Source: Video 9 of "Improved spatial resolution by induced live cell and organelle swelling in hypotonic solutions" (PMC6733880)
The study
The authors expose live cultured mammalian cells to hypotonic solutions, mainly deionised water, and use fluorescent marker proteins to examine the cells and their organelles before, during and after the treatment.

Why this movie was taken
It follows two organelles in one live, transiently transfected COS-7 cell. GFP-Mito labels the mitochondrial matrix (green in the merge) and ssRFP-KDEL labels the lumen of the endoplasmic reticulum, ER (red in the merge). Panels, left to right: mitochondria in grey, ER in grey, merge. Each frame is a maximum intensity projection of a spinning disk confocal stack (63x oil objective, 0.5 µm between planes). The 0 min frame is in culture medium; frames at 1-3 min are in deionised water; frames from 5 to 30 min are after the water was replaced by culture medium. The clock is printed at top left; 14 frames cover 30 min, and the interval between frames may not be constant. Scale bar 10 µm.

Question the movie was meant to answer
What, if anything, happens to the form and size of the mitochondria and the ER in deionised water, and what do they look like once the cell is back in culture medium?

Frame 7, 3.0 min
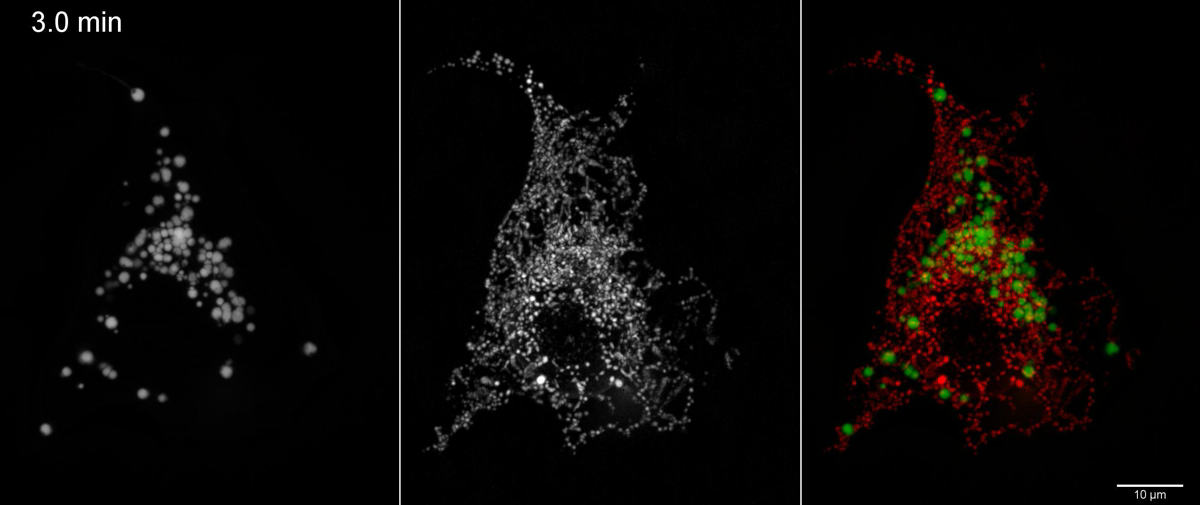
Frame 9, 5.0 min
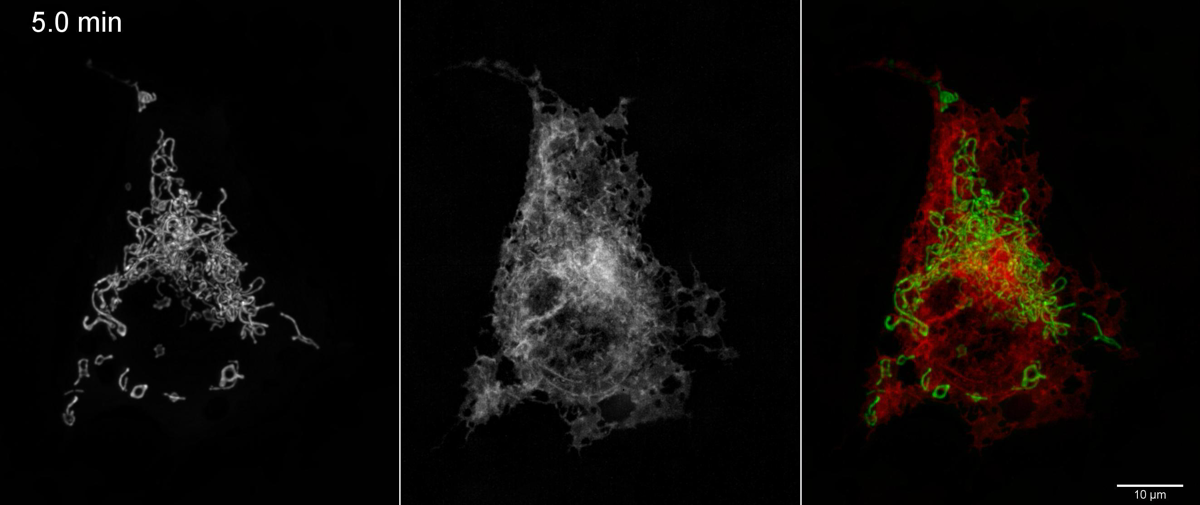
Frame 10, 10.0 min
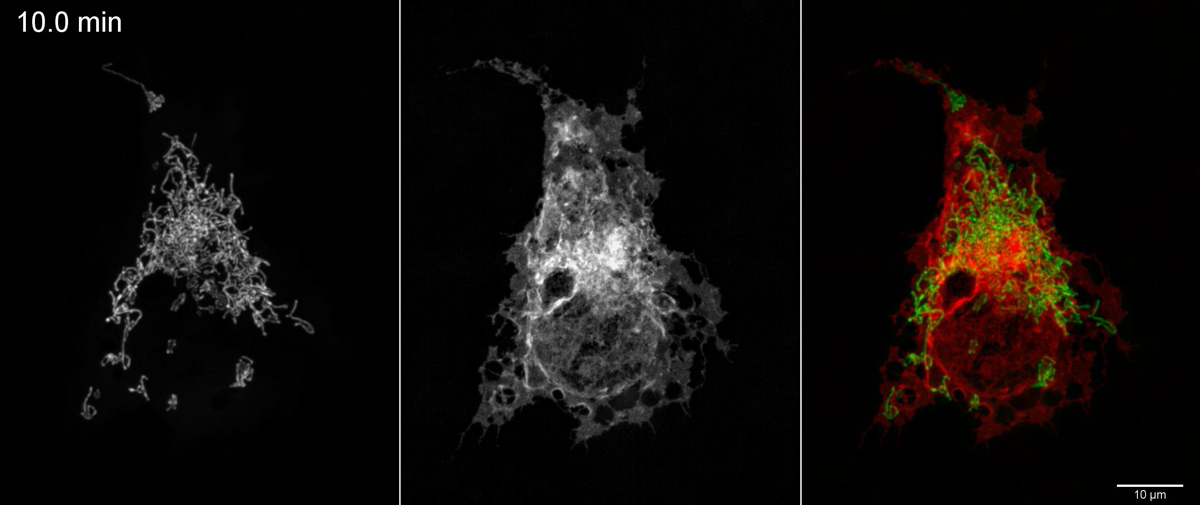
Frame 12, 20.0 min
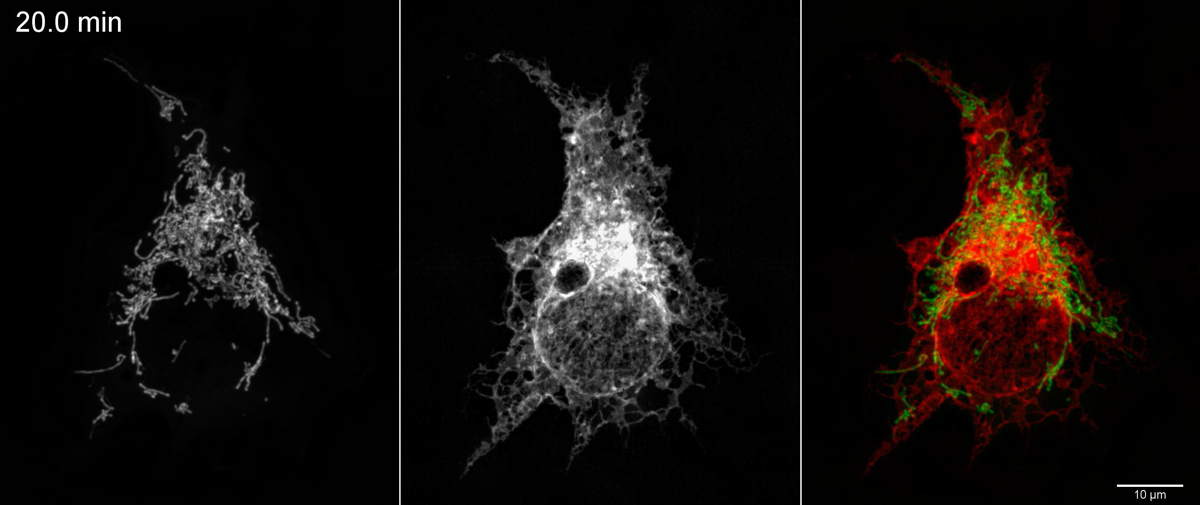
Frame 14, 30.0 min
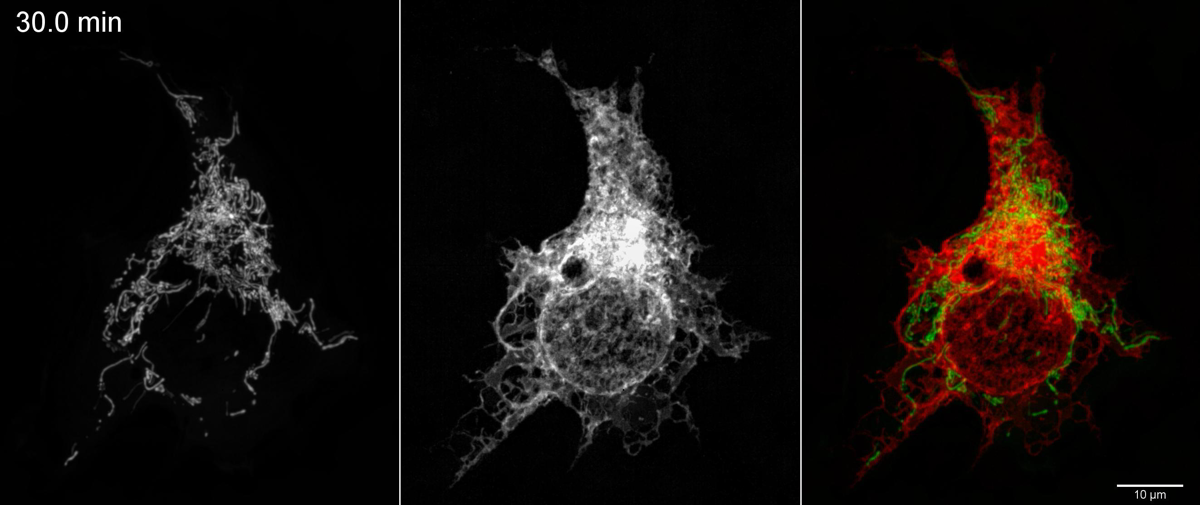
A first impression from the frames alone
The ER recovers through a transient sheet-rich form. Seen: spheres at 3.5 min become a joined network at 5 min, broad even areas at 10 min, and smaller, more open areas with fine polygons by 15-20 min. The sheets expand after the fast osmotic recovery, so they are not simply the shrinkage peak. Inference: joining or refilling of the lumen recovers before curvature proteins and microtubule pulling, so sheets are the default form of a reconnected ER. Dense unresolved tubules could mimic sheets.

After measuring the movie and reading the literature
ER passes through a sheet-like stage while recovering
In the one cell filmed, swollen in water and returned to medium, the outer endoplasmic reticulum did not go straight back to a fine net: it first looked broad and sheet-like, most so at the 10 min frame, and opened into fine tubules again by 15-20 min; whether these areas are true sheets, and why they form, is untested.

The evidence is one cell, with no repeat available: 0 of 2 other movies opened show ER after return to medium. The cause was not tested, and confocal projections cannot prove that the broad areas are true sheets.

What is seen is clear. In water the luminal ER marker gathers into beads. By 5 min the network signal is back but its edge is broad and even; at 10 min patches with rounded holes and short spikes border much of the cell; by 15-20 min they open into fine polygons. In the outer 4.5 µm, flat signal is 0.135 before water and 0.204, 0.258, 0.151 and 0.105 at 5, 10, 15 and 20 min, with near zero in the beaded frames. Thin-tubule length is lowest at 10 min. The peak survives when the same pixels are compared throughout, and simulated shrinkage does not produce it. Blur gives less wide patching.

Some results go the other way. Overlaying two shifted copies of the ER comes close to the 10 min values, so layering in a contracted cell remains possible. Only three of five sectors peak clearly at 10 min; lower left peaks at 5 min, upper left hardly changes, and upper right is sheet-like again at 30 min. Sheets are present before treatment.

The reader's cause is only partly supported. 'Joining' is probably not needed: COS-7 luminal marker still recovers after bleaching at 3-4 min in water and fails from 5 min (Supplementary Fig. S6c, one cell per curve), and the ER membrane stays net-like between luminal blobs in a U-2 OS cell. Refilling is enough. Weak outward pulling is plausible: mitochondria are least spread at 10 min and later straighten, and microtubule loss is used to raise sheets in COS-7. But they are still contracted at 15 min, when the ER is already opening, and the correlation is not significant. COS-7 volume falls below its starting value within about 2.5 min of return (Fig. 3b), so the sheet-like peak probably comes later than shrinkage. A curvature-protein delay has no evidence for or against.

The paper reports reversibility but, in what I read, no sheet stage; Fig. 6 stops at 5 min and S6 images are too coarse. The nearest paper opened is plant ER turning cisternal on plasmolysis, where it persists. What is left as new is the transient stage after hypotonic beading, in one mammalian cell. Live super-resolution of ER membrane and microtubules in several cells, with and without nocodazole, would decide it.

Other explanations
Not mutually exclusive.
1. Dense tubular matrix or nanohole-rich sheet rather than plain sheet (about 0.3). For: confocal cannot separate them, and STED finds such forms in COS-7, also under nocodazole. Plateau-to-tubule brightness does not discriminate (1.56 at 10 min, 1.53 at 0). Against: nothing decisive.
2. Layering in projection as the cell contracts and thickens (about 0.2). For: simulated two-layer overlay comes close to the 10 min values; footprint is 7% below 0 min. Against: pure shrinkage does not reproduce it; footprint at 15 min is the same as at 10 (54,763 vs 54,662 px) while patches shrink; the 10 min patches are even, with sharp rounded holes. Without the stack it stays open.
3. Fusion of fragments before curvature proteins recover (about 0.05). For: ER form depends on atlastin, reticulon and lunapark. Against: COS-7 luminal mobility is retained at 3-4 min in water.
4. Ordinary sheet fluctuation or one-cell chance (about 0.15). For: sheets at 0 and 30 min, sectors out of step, no untreated course. Against: 10 min is the extreme on every whole-periphery measure.
5. Defocus or blur (<0.05): sharp holes and blur test argue against.

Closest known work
Nearest: PMC5853952 (opened, passages). Plant ER becomes more cisternal on hyperosmotic plasmolysis and stays so through 20 min of recovery. Same: tubule-to-cisterna change around an osmotic volume loss. Differs: plant, hyperosmotic, persistent, no bead stage. Left as new: a transient sheet-like stage after hypotonic beading in one mammalian cell.
PMC6733880 (source; passages, figures and S6/S7 opened): same cell, reversible ER swelling, no sheet stage reported.
PMC6314542 (opened, passages): COS-7 STED; sheets under nocodazole or Climp63, with nanoholes and packed tubules; no osmotic recovery.
PMC5021524 (opened, passages): atlastin, reticulon, lunapark set tubule, sheet and fragment balance; no osmotic treatment.
PMC11069511 (opened, passages): hypotonic giant ER vesicles in COS-7, larger with Climp63 or nocodazole; return to medium not seen in passages read.
PMC2668765 (opened, passages): reversible neuronal ER fission after NMDA; no sheet intermediate in passages read.

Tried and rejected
Fixed-threshold opening alone: not relied on because the ER core brightens; relative thresholds and a flatness measure gave the same peak. Moving periphery as the cause: fixed pixels keep the peak, and simulated shrinkage does not make it. Layering: simulated, and not rejected. Plateau-to-tubule brightness: not discriminating. Blur: insufficient. Mitochondrial spread as a proxy for outward pulling: suggestive, not significant, and out of step at 15 min. Hypotonic loss of microtubules: no relevant title returned. Literature searches found no transient sheet stage in mammalian osmotic recovery, within titles and abstracts of open papers only.

